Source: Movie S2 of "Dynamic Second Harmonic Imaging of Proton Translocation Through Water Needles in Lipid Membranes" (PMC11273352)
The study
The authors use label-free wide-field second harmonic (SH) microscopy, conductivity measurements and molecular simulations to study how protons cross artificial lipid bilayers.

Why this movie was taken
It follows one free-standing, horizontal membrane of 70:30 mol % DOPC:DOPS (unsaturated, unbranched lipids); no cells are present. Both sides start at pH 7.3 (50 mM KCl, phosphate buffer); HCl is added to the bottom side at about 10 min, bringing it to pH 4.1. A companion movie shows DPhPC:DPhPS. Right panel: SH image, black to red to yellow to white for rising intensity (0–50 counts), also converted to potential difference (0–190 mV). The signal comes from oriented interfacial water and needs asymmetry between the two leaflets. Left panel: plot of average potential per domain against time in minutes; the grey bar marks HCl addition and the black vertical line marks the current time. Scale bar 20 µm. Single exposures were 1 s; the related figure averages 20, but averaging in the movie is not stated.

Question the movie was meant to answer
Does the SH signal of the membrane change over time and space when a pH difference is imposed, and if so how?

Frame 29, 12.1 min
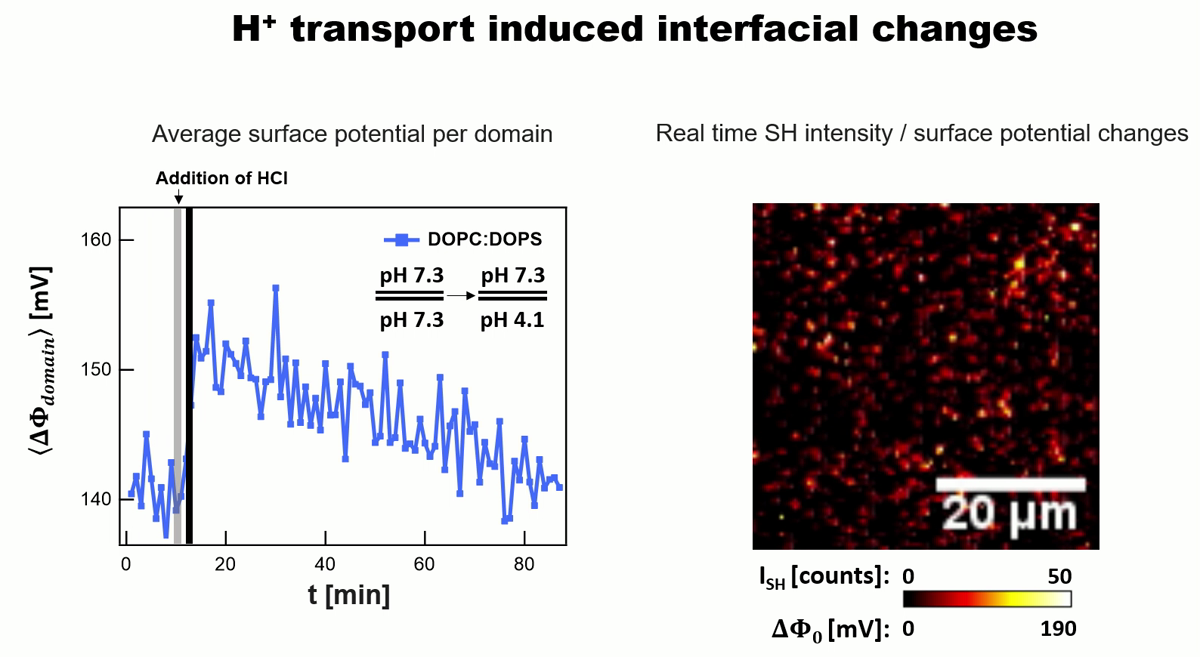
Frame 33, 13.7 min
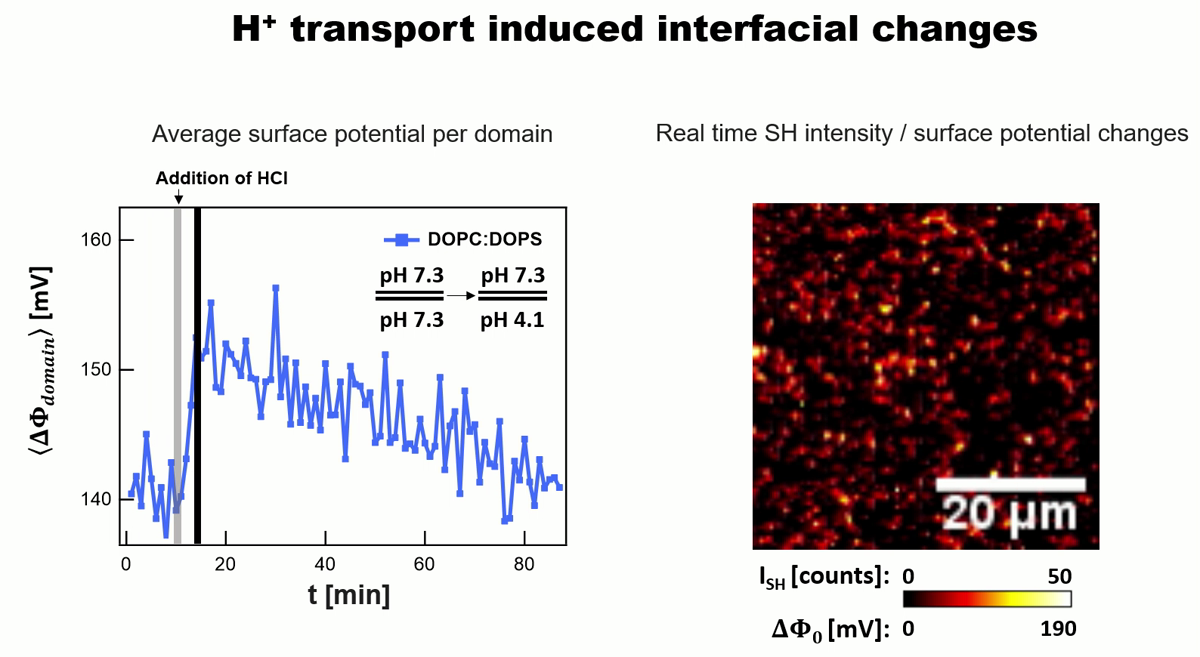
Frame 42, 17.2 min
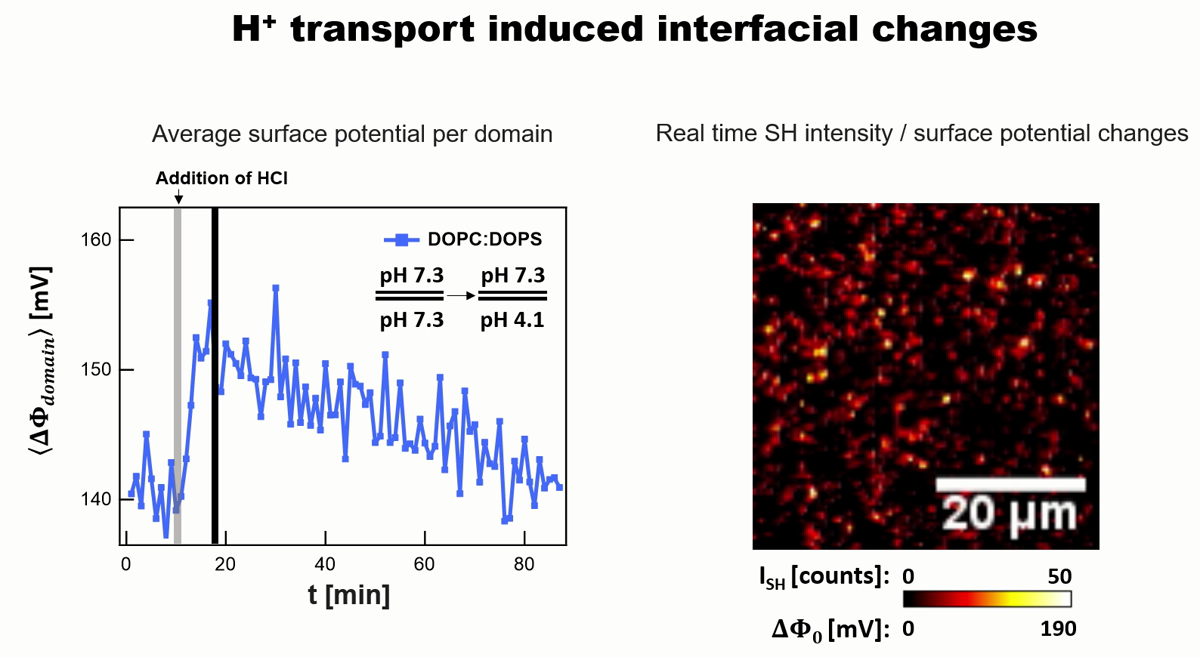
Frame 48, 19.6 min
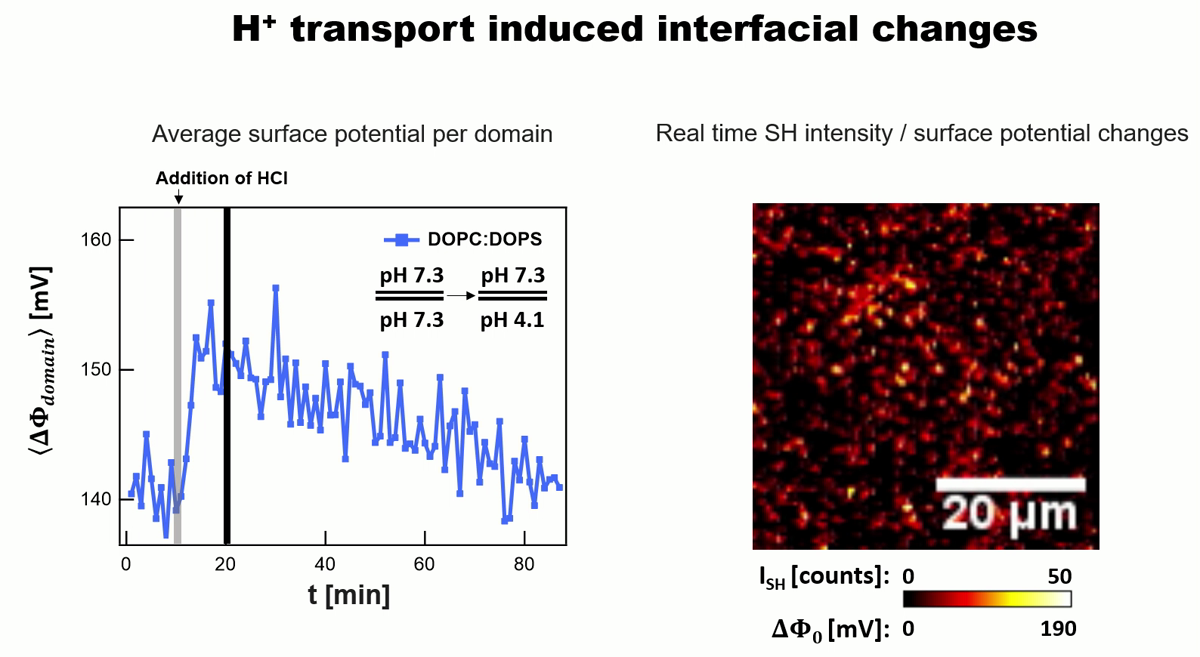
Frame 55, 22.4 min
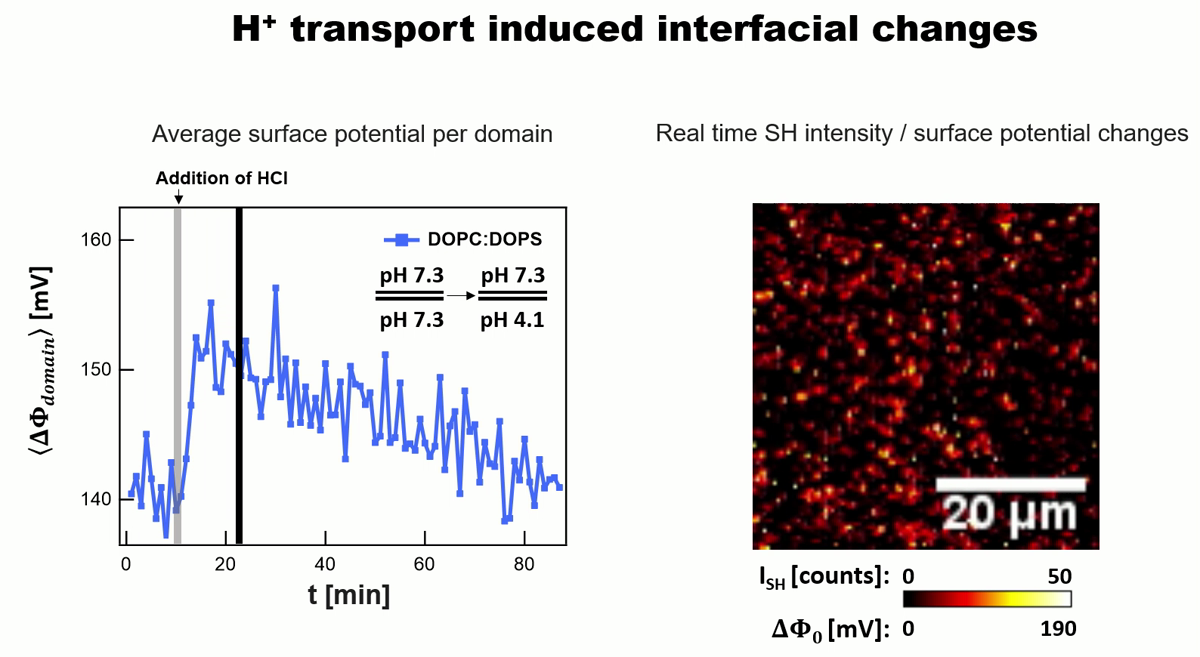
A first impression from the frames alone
Acid on one whole face adds more speckles instead of a uniform glow. Seen: after acid the number and area of patches roughly double, but the membrane between them stays near black and individual patches brighten only modestly. The plotted average per domain rises about 8%, while total signal rises about 45% by the notes. Established: if lower-leaflet DOPS is protonated everywhere, the leaflet difference, and hence oriented water, should increase everywhere. Inference, two opposite readings. The asymmetry may really be confined to transient micrometre domains where protons bind or cross. Or a nearly uniform signal may be so photon-poor that, after smoothing and thresholding, it appears as random speckle, more numerous when brighter. The second would also explain complete turnover between views and a per-domain average that barely moves.

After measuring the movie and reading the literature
Acid adds specks; photon counting could explain them
After acid reaches one side of this membrane its image gains more bright specks of the same size and brightness, and averaging leaves no dark holes, which is what too few photons from a broadly brightening membrane would look like, but very brief real patches would look the same in this movie.

The test that would decide the cause cannot be run: it needs raw photon counts, the camera's single-photon spot, or the same light on two cameras. What follows is from one compressed movie of one membrane, with one companion movie.

After acid reaches one face, the image gains more specks. All 42 frames at 14-32 min exceed the pre-acid mean, and 39 exceed the brightest pre-acid frame. Mean signal rises 1.38-fold and patch area nearly doubles, but brightness within patches changes by no more than 2%. The number of patches rises at thresholds of 10 counts and above, not below 7. The dark gaps are partly a display effect: they brighten 22-25%.

Averaging leaves no holes. Of 70 blocks, 68 gain signal. The gain is uneven: the right third rises only from 3.79 to 4.42 and is back at 3.80 by 40-60 min. The paper's decay map already shows uneven response.

The added signal behaves like more events. Variance follows the mean with exponent 1.01; simulated events give 1.03 and simulated brightening 1.77. Speck size is 1.27-1.30 um before and after acid, and 1.25-1.27 um in the other lipid. Frames share almost no pattern. The camera is intensified and electron-multiplied, and any fitted spot above camera noise counted as a domain.

Several results go against a simple photon reading. Brief simulated domains of a few photons give the same exponent and nearly the same size. Simulations without a pedestal give too many patches; with one, they mispredict variance. A block-wise exponent was 1.4. Published per-domain means shift by 9-11 mV, and a 2026 paper reports interface fluctuations above bulk noise. In the companion movie all 40 frames rise, but variance/mean also rises 13% and weak coarse patterns persist.

So the specks being more and not brighter is seen, and a permanently dark membrane between fixed sites is excluded. That photons rather than brief domains make the specks is inferred: about 55% against 30%.

The authors already state that acid 'generates new SH domains' and plot it; the nearest other papers, PMC9814626 and PMC13507475, describe the same kind of fragmented, uncorrelated signal. What remains new is the event-like statistics, the brightening gaps and the untested counting-noise reading, not found in the open papers searched.

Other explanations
1. Real domains lasting well under a second, of fixed size and strength, more numerous with acid (the authors' view): about 30%. For: same statistics as photons; spots wider than the stated 390 nm resolution; per-domain shift in 1 s histograms. Against: needs size and strength independent of acid and of both lipids; size is also fixed for Ca, Ba and Mg. The excess width may be the camera's blob (untested).
2. Counting noise plus substantial real variation broader than about 3 um: about 10% here, more in DPhPC:DPhPS (3.2 um block correlation 0.125 at lag 1 against 0.026). For: uneven gain by thirds. The right-side deficit could also be beam drift or membrane tilt (untested).
3. Existing domains only become brighter: <3%. Exponent 1.01 against a simulated 1.77 or more.
4. Fixed acid-binding sites on a dark membrane: <1%. No holes, almost no correlation between frames.
5. Display or compression artefact: <2%. Seen with two colour inversions and in printed Fig. 2B.

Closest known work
Nearest: PMC11273352 (source; opened), same observation, explained as real domains. PMC9814626 (opened, part): 2020, same kind of microscope, divalent ions; fragmented SH instead of uniform binding, same spot size for three ions, no frame-to-frame correlation; explained as ordered-water domains. PMC13507475 (opened, passages): 2026, same group and camera type; water spots 1.14 um and <1 s, dye spots 1.62 um with a >40 s component; states noise levels but keeps the membrane-potential reading. PMC9989880 (opened, passages): Ca2+ on vesicles, 1.5-3 um domains. PMC6289965 (opened, passages): neurons, spatial fluctuations read as channel activity. PMC4825609 (opened, passages): photon events spanning several pixels on an electron-bombarded camera, a different camera and no membranes. What is left as new: only the measured event-like statistics and brightening gaps, and the counting-noise reading, which did not turn up in 8 searches of open papers.

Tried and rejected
Brightening of existing patches: rejected. Fixed sites: rejected. A uniform noiseless pedestal: rejected, it leaves no zero pixels and raises area too little. Telling photons from brief domains by exponent or spot size: tried, failed, so probability was lowered from 65% to 55%. The power check passed for events against brightening, and larger simulated domains (sigma 11 px, 1.5 um) clearly raised large-bin Fano factors, so broad domains would have been seen. Saturated objects were not driving the exponent. The exponent test depends on the pedestal: with 1.6 counts of fixed pedestal even pure events give 1.68, so exponent 1 is evidence only if little fixed pedestal is present. First colour inversion had a gap; repeated with a second scale.

